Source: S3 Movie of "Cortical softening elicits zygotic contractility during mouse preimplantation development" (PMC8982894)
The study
The authors film living mouse embryos during the cleavage divisions to study periodic waves of contraction of the actomyosin cortex, which were already known from later stages. They alter cell size and cell mechanics to ask what controls these waves.

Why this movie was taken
It is part of a test of cell size. Vx-680 inhibits Aurora kinases. Embryos were given 2.5 µM Vx-680 for about 3 h shortly before the second cleavage, to block that division, then washed, so that they reach the time of the 4-cell stage with cells the size of 2-cell stage cells. Left panel: control embryo with DMSO (solvent only). Right panel: embryo treated with Vx-680. Both are transmitted-light (phase contrast) images with no fluorescent marker. The overlaid lines are velocity vectors from Particle Image Velocimetry, which measures displacement between two consecutive images: magenta for upward movement, green for downward. Whole-embryo drift can also produce vectors. One image every 5 s, clock from 0 to 595 s. Scale bar 20 µm.

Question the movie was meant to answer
How do the cells move over about 10 min in each embryo, is any of the movement periodic, and does it differ between the two conditions?

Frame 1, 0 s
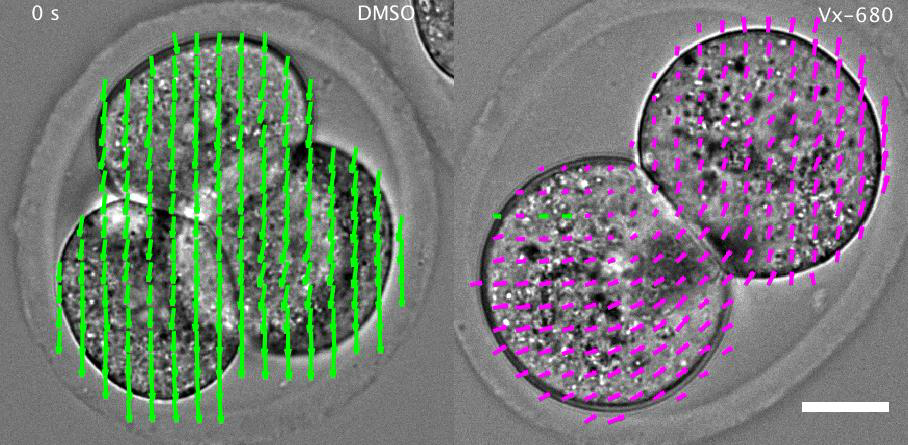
Each mouse embryo is a few blastomeres inside the zona pellucida. Under each plasma membrane lies a thin actomyosin cortex, whose tension rounds the cell and competes with adhesion at the contacts. In later-stage embryos, local bursts of myosin contraction travel around this cortex as periodic waves, probably by cycles of activation and delayed inhibition, as modelled for other excitable cortices (PMC9000090). Cleavage normally halves cell volume without growth, so cell size and developmental age change together. Blocking the second division with the Aurora kinase inhibitor separates them, and the test is whether large cells of 4-cell age still behave like their controls.

The control embryo shows three blastomeres of about 40–50 µm, with the fourth presumably outside this focal plane. The treated embryo has only two, each about 56 µm across, close to the 1.26-fold larger diameter expected for doubled volume, which supports a blocked division. In both, the cells remain rounded with deep clefts between them, so neither embryo has compacted, and no furrow is evident.

The control vectors are long and nearly parallel across all its cells, and the zona moves with them, about 0.3 µm in 10 s, so they report whole-embryo drift. The treated cells and their zona also shift together, about 0.2 µm the other way, so this motion is mostly drift too. One interval cannot reveal periodicity; that needs reversals in local motion beyond the shared drift.

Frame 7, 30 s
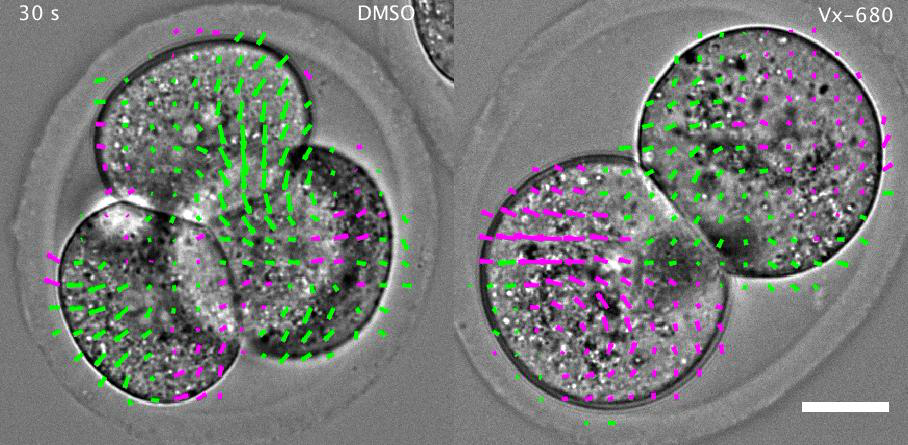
The blastomeres are starting to move independently in both embryos, but this does not yet show a contraction wave. In the control, the shared motion fades over about 20 s, which supports whole-embryo drift as the source of the first vectors. By 30 s most of its cytoplasm is nearly still, except for a downward-moving patch in the upper cell beside its contact with the right-hand cell. The sharper contacts suggest that the embryo also shifted slightly in depth, which could produce some of this local signal.

In the treated embryo, the lower cell moves as a unit at 20–25 s while its partner barely moves, so embryo drift alone cannot explain it. At 30 s only a narrow band of that cell moves fast, perhaps streaming granules or a tracking error. All outlines stay round without clear local flattening or bulging. Cortical waves in later-stage embryos take roughly 80 s per cycle, so 30 s is too short to judge rhythm in either embryo.

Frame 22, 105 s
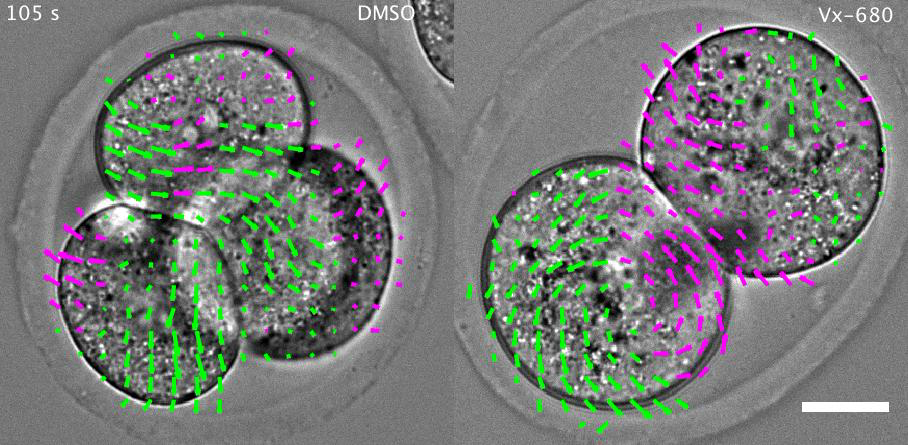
Individual blastomeres in both embryos now reverse direction, the first hint of oscillation. In the treated embryo, the lower cell moves up and left until about 55 s, then down and right at 60–90 s. Its partner moves down at 55 s and mostly up at 90 s. Because the two cells peak at different times and the zona hardly moves, whole-embryo drift cannot explain this. In the control, the lower-left cell changes from upward at 55 s to downward at 70–90 s, while the upper cell is nearly quiet by 80–90 s.

The large lower cell shifts bodily: its granules and its free flanks move together by roughly 0.6–0.8 µm, along the direction of the contact, while its outline stays round. Pull from a contracting patch of cortex could move the cell this way, but rotation or rocking against the neighbour could too. By 105 s motion differs within the cell: the outer side moves down while the side near the contact moves up, a swirl rather than translation. Reversals about 35–40 s apart would fit a cycle near 70–80 s, but one reversal does not establish a rhythm. The coherent movement at 40 s makes the band at 30 s less likely to be purely a tracking error.

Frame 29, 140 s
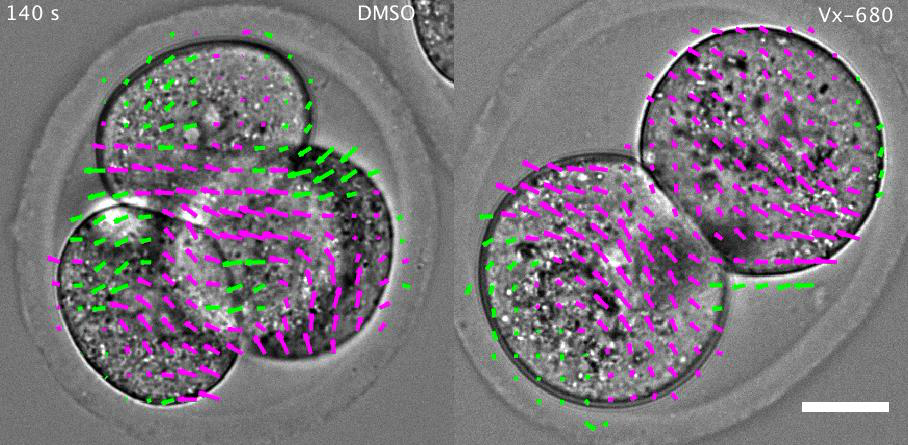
The large cell-cycle-blocked blastomeres remain mechanically active. The lower one swings from its swirl at 105 s into coherent up-and-left motion by 120–135 s, then its outer half quiets by 140 s while the side near the contact keeps moving. Its last up-left phase ran from about 20 to 55 s and was fastest near 35 s, so this is a return after roughly 95 s, consistent with one cortical cycle. Its partner is nearly quiet at 120 s, so drift cannot explain that peak; by 140 s both move up-left and the zona shifts slightly the same way, so drift now contributes a little.

In the control, the upper cell slides toward the right-hand cell's side at 110–125 s and then stops. The lower-left cell's lower part moves upward at 140 s, about 85 s after its upward phase at 55 s. The right-hand cell reverses upward by 120 s, then its flow curls, upward on the outer side and leftward near the upper cell. Local contractions probably drive these flows, but rocking remains possible. Consecutive vector fields come in identical pairs, so motion is sampled every 10 s, and one return per cell cannot establish rhythm or a difference between conditions.

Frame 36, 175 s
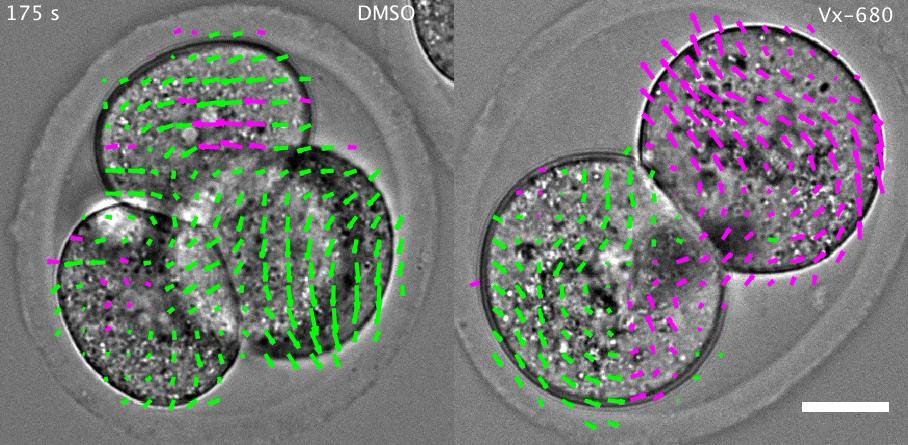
Blastomeres in both embryos keep reversing out of step, which strengthens the case for motion generated within each cell. In the control, the upper cell, which slid rightward at 110–125 s, now slides back to the left, fastest at 160–175 s, while its zona stays still. The right-hand cell's upward, curling flow at 140–150 s switches to downward by 160 s and stays coherent to 175 s. Its lower-left neighbour moves upward at 160–165 s before quieting, so drift cannot explain both. The contact between the upper and right-hand cells sharpens around 160 s, so tilt or a shift in depth may contribute.

In the division-blocked embryo, the lower cell swirls again at 150 s, then its outer half moves down and right by 170–175 s, roughly 90–100 s after it last did so at 70–80 s. With the 95 s return of its up-left phase, this favours a cycle, though the swirl recurring after only 45 s shows it is irregular. Its partner keeps moving upward, now fastest near its free surface away from the contact, perhaps because cortical contraction elsewhere pushes cytoplasm there. Rolling remains possible without clear outline deformation.

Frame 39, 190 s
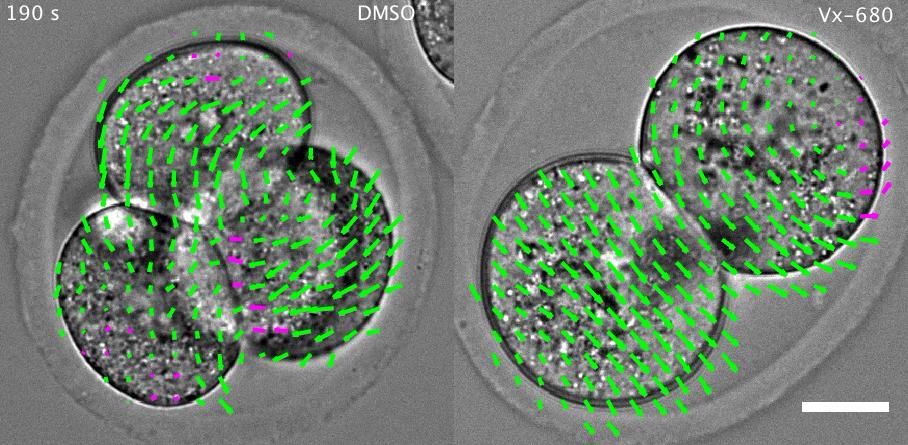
The large division-blocked blastomeres abruptly reverse. The upper-right cell's contents, moving up and left at 175 s, run down and right by 180 s, while the lower cell's swirl changes sense: its outer side now rises and its contact side descends, the opposite of 105 s and 175 s. Circulation around the middle of a cell whose outline stays round fits rotation against its neighbour, perhaps driven by unequal cortical pull, at least as well as a passing contraction. By 190 s the lower cell moves coherently down and right along with the contact half of its partner. The zona moves the same way by about half as much, so drift adds to this, although the partner's far half lags.

In the control, the right-hand cell's downward flow narrows to its outer half, then turns down and left; the upper cell, still near the end of its leftward slide, follows by 190 s while most of the lower-left cell is slow. The treated lower cell's coherent down-right motion returns about 110–120 s after 70–80 s, longer than the 95 s return of its up-left phase, so its cycle is uneven.

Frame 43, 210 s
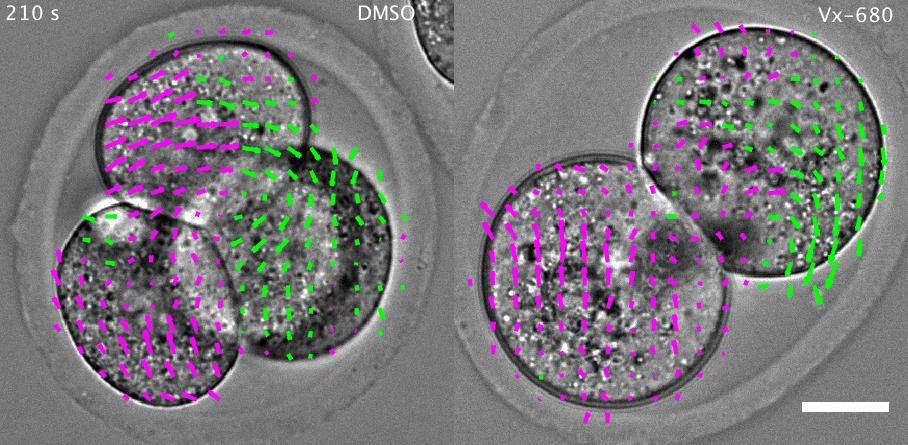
The control's upper blastomere reverses and now slides rightward at 200–210 s, by 0.15–0.2 µm every 10 s while the zona is still. It last moved this way at 110–125 s and leftward at 160–175 s, so its sideways motion may be a cycle of about 100 s. The lower-left cell's lower part also rises at 210 s, after 55 s and 140 s, a spacing of 70–85 s. The right-hand cell flips up at 200 s and down again by 210 s, much less regularly.

The lower division-blocked blastomere stops descending and turns upward, probably the start of a third upward phase. Its earlier ones began near 20 and 100 s, so the spacing is roughly 80–110 s. The reversal is staggered: by 200 s its outer half has turned upward while the contact side still descends, and by 210 s the whole cell moves up slightly. The partner's contact half then slackens while its far side keeps descending. Uniform drift would not give this order; a travelling cortical contraction or one cell pushing its neighbour could, and rotation remains possible because the outlines stay round. With vectors sampled every 10 s, no difference in period between small and large cells is clear.

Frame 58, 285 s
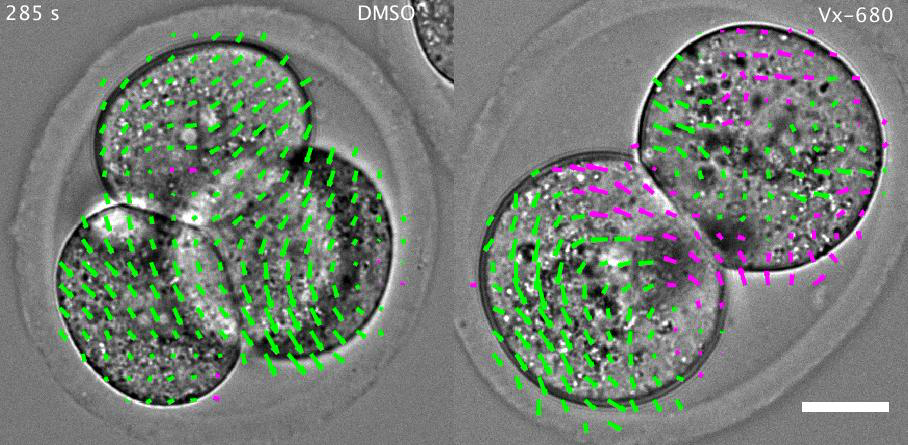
The division-blocked blastomeres still cycle, and both now show it. The lower cell shifts up and left by about 0.4 µm between 220 and 240 s, roughly 100 s after it did so at 120–135 s. Its partner follows, rising from about 225 to 270 s with a lull at 240 s, fastest near 255 s, also about 100 s after its last rise. At 250 s the partner moves strongly while its neighbour is almost still, so drift cannot explain it. The lower cell's swirl with its outer side descending appears at 235 s and again at 285 s, with a quiet spell and a downward phase between. That 50 s gap, like the earlier 45 s one, suggests that swirling follows a less regular course than the whole-cell shift.

In the control, the upper cell's rightward slide ends near 240 s and reverses to leftward by 260–280 s, about 100 s after the last leftward phase. The right-hand cell's contents fan out toward its free surface at 235 s, as if squeezed from the contact side, though a focus shift could mimic this. They then rise at 240–260 s and descend from 270 s. The lower-left cell peaks upward at 220 s, then descends. By 285 s all three control cells move mostly downward, but the zona is nearly still, so this is not whole-embryo drift.

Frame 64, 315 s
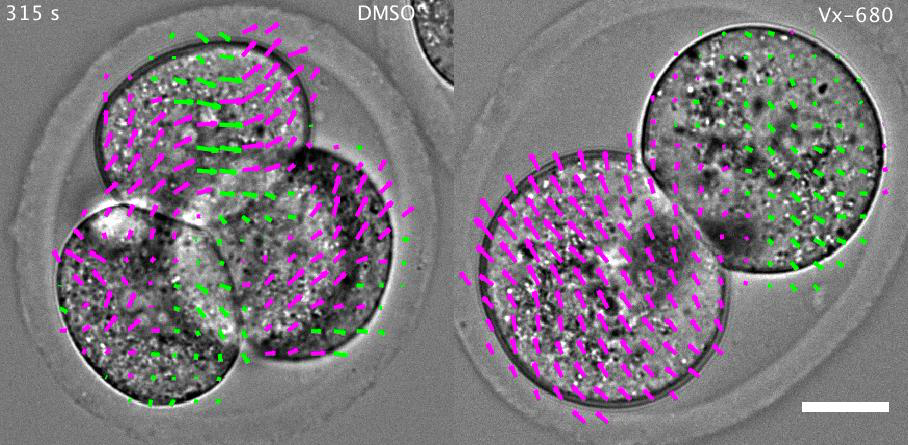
The lower division-blocked blastomere enters a fourth upward phase, so its oscillation persists. Earlier phases were fastest near 35, 130 and 230 s, and it rises again at 310–315 s, which continues a spacing of about 100 s. Both large cells first move down and right together at 290–295 s, with the zona moving about half as much, so part of that is drift. By 300–305 s the lower cell slackens and its upper part moves sideways while its partner keeps descending. Then the lower cell rises as a whole while its partner almost stops, which drift cannot explain. The partner's own descent recurs about 110 s after 180–190 s. Each cell probably runs its own contractile cycle, loosely coupled through the contact, although bodily rotation remains possible with outlines this round.

In the control, the descent at 285 s fades. The upper cell turns rightward again by 310–315 s, about 100 s after its last rightward slide, and remains the most regular cell of this embryo. The outer part of the right-hand cell rises weakly, 65–75 s after its last rise. The lower-left cell has risen weakly since about 290 s, some 75 s after its 220 s peak. The two conditions still overlap in period.

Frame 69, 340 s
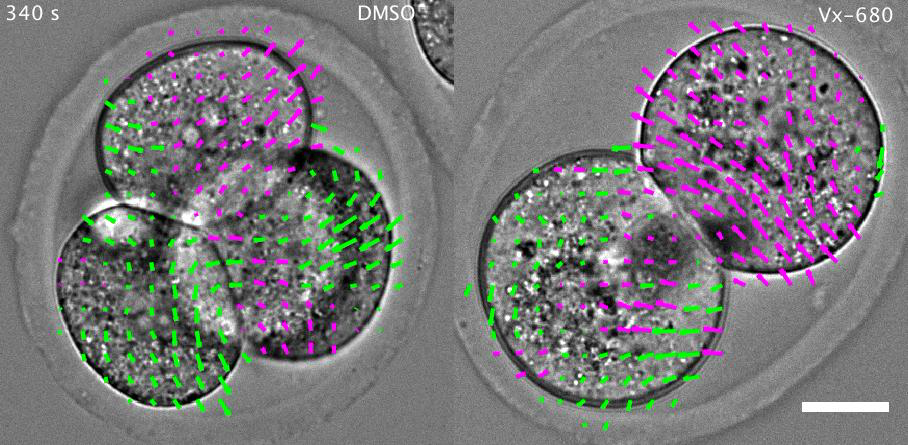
The upper-right division-blocked blastomere begins its third clear rise, which strengthens the case for a repeating cycle. Its contents rose from about 140 and 225 s and do so again at 340 s, onsets roughly 85–115 s apart. The reversal passes through a swirl at 330–335 s, when the outer half descends, the bottom sweeps toward the contact and the contact side moves up and left. Its neighbour, fastest near 330 s, is mostly slow at 340 s. In the last three cycles this cell has risen about 15–30 s after its neighbour, so the two are probably coupled by pushing or pulling at the contact, though similar independent periods could give the same order.

In the control, the lower-left cell descends from 320 s, fastest near its lower contact side at 330–335 s, while the upper cell ends the rightward slide that began near 300 s. At 340 s the right-hand cell's contents move inward from its free surface, perhaps from local cortical contraction, but no indentation is clear and focus has shifted. No difference in period is evident.

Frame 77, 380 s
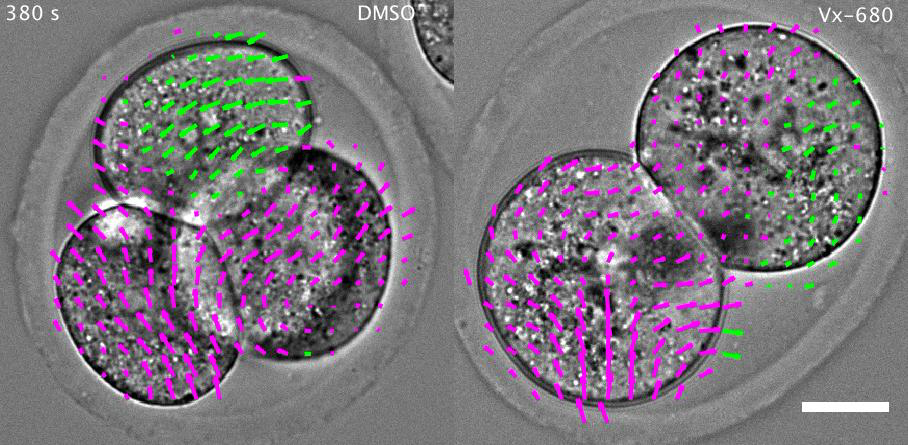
The upper-right division-blocked cell completes its third rise, from 340 to about 375 s; its granules and free outline again shift together by about 0.5 µm, and they are furthest up-left at 180, 275 and 380 s, a steady spacing of 95–105 s. By 375 s its upper part still moves up and left while its contact-side edge turns down, and at 380 s it is almost quiet.

Its neighbour breaks step. It swirls at 355–365 s with its outer side descending, then moves down and right at 375 s and up again at 380 s, fastest from its lower pole, with flow fanning toward the sides. These movements are brief and leave the cell almost where it was, so they are not a full fifth swing. Contraction near the lower pole could push cytoplasm this way, but no flattening is visible.

In the control, the upper cell slides down and left from 360 to 380 s, again about 100 s after its last leftward phase. The lower-left cell flips from descent to rising by 360 s and the right-hand cell follows by 375 s, about 65–80 s after their previous rises, ruling out drift alone. The intervals in small and large cells still overlap.

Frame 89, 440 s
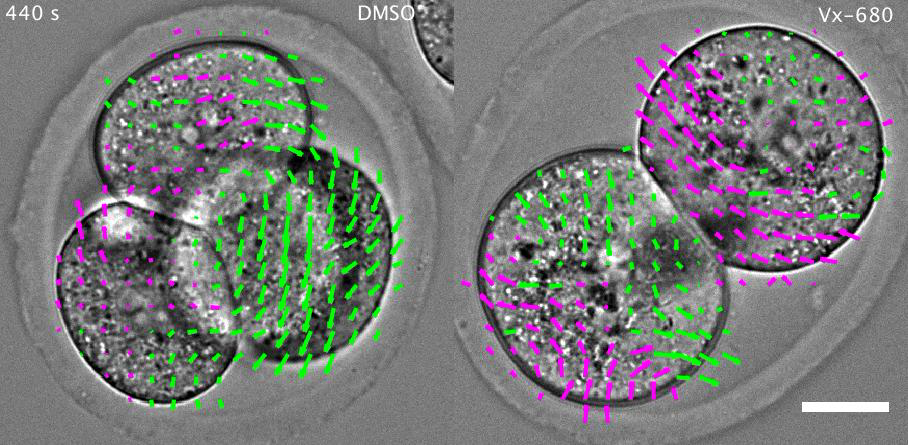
The regular whole-cell swing of the division-blocked blastomeres is fading. The upper-right cell descends at 410 s and nearly stops at 420 s; at 430 s its bottom sweeps toward the contact, and by 440 s the contact side moves strongly up and left while the far half barely moves. The same sequence opened its rise at 330–340 s, about 100 s earlier, but this time the cell as a whole hardly shifts. Rocking hinged at the contact would move the far half most, so this pattern fits it poorly; a local or travelling cortical contraction fits better.

Both treated cells jump rightward at 390 s while their zona barely moves, so this is motion of the cells, perhaps one pushing the other, rather than drift. The lower cell's contents rise at 400 s and again by 430 s, then its top descends as its lower pole ascends, but none of this lifts the cell as a whole.

In the control, the right-hand cell descends from 420 to 440 s while the upper cell slides up and right at 420–450 s, 100–110 s after it last did so, which drift cannot explain. Conditions still overlap.

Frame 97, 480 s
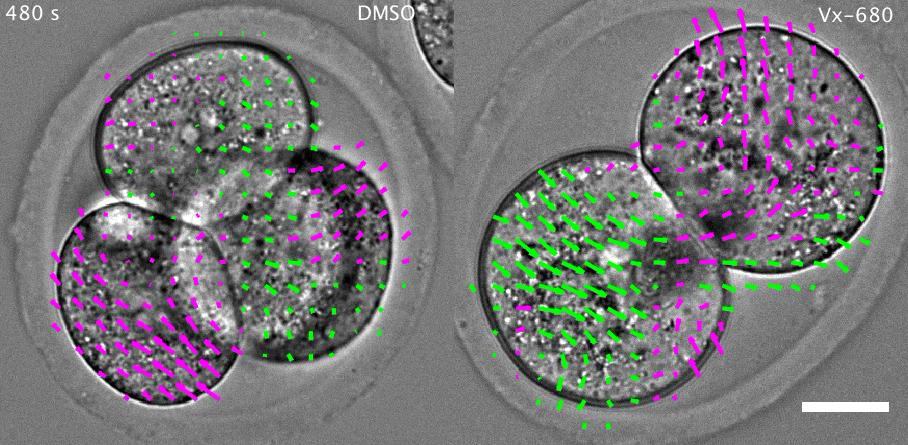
The upper-right division-blocked blastomere does not repeat its earlier steady 30 s rise, so the 100 s sequence hinted at by 440 s has lapsed. What rise there is is broken by descents at 455 and 475 s. The neighbour descends with it both times while the zona moves less than half as far, so a push or pull through the contact probably contributes along with some drift. Between these lurches, at 460–465 s, the lower cell's outer side rises while its upper part sweeps toward the contact. By 480 s the upper cell rises as its neighbour moves down and right, which drift cannot explain.

The control cells keep a clearer order. The right-hand cell slows by 455 s, rises from 460 s and is fastest along its free side at 475 s, 85–100 s after its rise at 375 s. The upper cell's rightward slide ends near 455 s, and it then moves weakly down and left at 460–475 s, 80–95 s after doing so at 380 s. The lower-left cell flips from descent to a strong rise by 480 s. Outlines stay round, so cortical waves remain inferred, and the periods still overlap.

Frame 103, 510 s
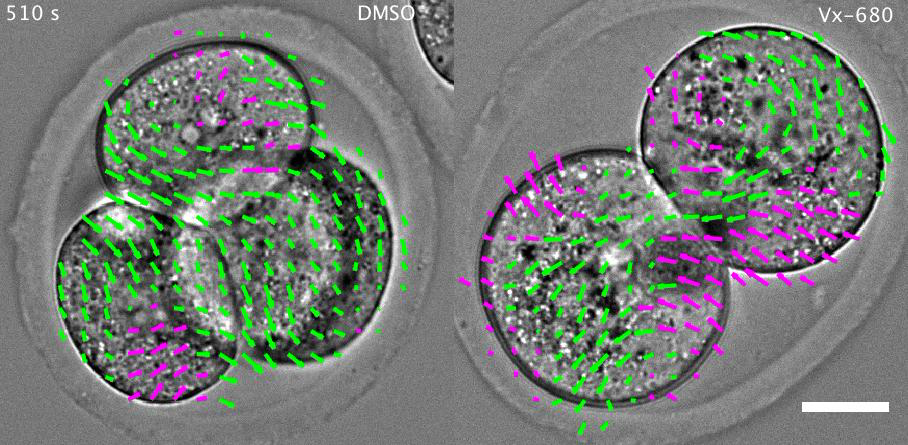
The control blastomeres keep the steadier rhythm. The upper cell, nearly still at 490–495 s, moves up and right at 500–505 s, only about 60 s after the middle of its last rightward slide; its side-to-side cycle, about 100 s until now, has become shorter and weaker. The right-hand cell descends from 490 s, strongest at 500–505 s, while the lower-left cell still rises, so drift cannot explain both. By 510 s most of the embryo's contents move down and right, although the zona shifts very little, so this is mainly the cells themselves.

The division-blocked upper-right cell reverses in quick succession: its outer half descends at 490 s, the cell rises at 500 s, then it swirls at 510 s, its outer side descending and its bottom sweeping toward the contact. That sweep follows those at 330 and 430 s by about 100 and 80 s, so a rhythm may persist beneath the irregular motion, although the cell as a whole no longer swings far. Its neighbour is mostly quiet at 500 s except beside the contact. With outlines round, cortical waves and rotation remain unresolved, and the periods overlap.

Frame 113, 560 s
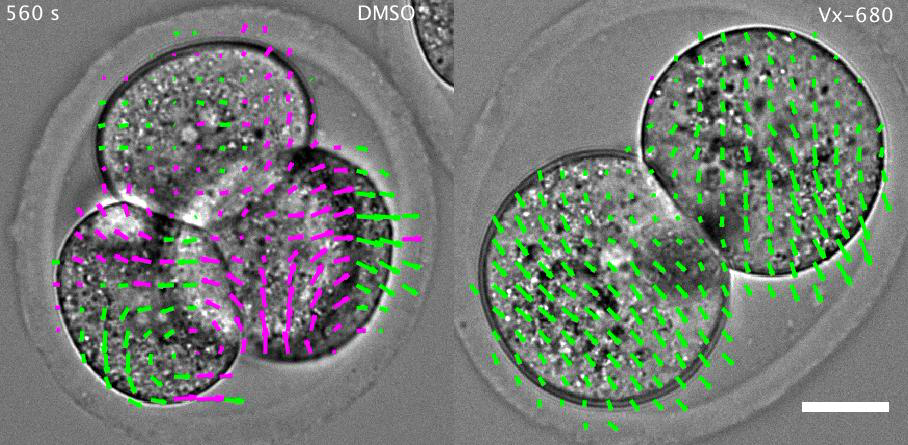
The control right-hand blastomere shows its strongest rise, and its flow turns as it goes. Its contents rise from 520 to 560 s, but the flow turns steadily, from up toward the contacts at 520–535 s, through straight up at 545 s, to outward at the free side by 560 s. A contraction pushing cytoplasm ahead of it as it circles the cell would do this, although rolling remains possible, and during its rise at 225–260 s the flow turned the opposite way, so any circling has no fixed sense. The rise begins about 60 s after the last. The upper cell moves weakly down and left at 540–550 s, about 45 s after its last rightward movement. The lower-left cell rises, descends at 545 s, then circulates at 560 s.

In the division-blocked upper-right cell, descent shifts from the contact half at 520–535 s to the lower free side by 550 s. No rise follows its 510 s sweep, which weakens the sequence I proposed as its rhythm. By 560 s both large cells move down and right by 0.2–0.3 µm while the zona moves less than 0.1 µm, so this is mostly their own motion. No difference in period is established.

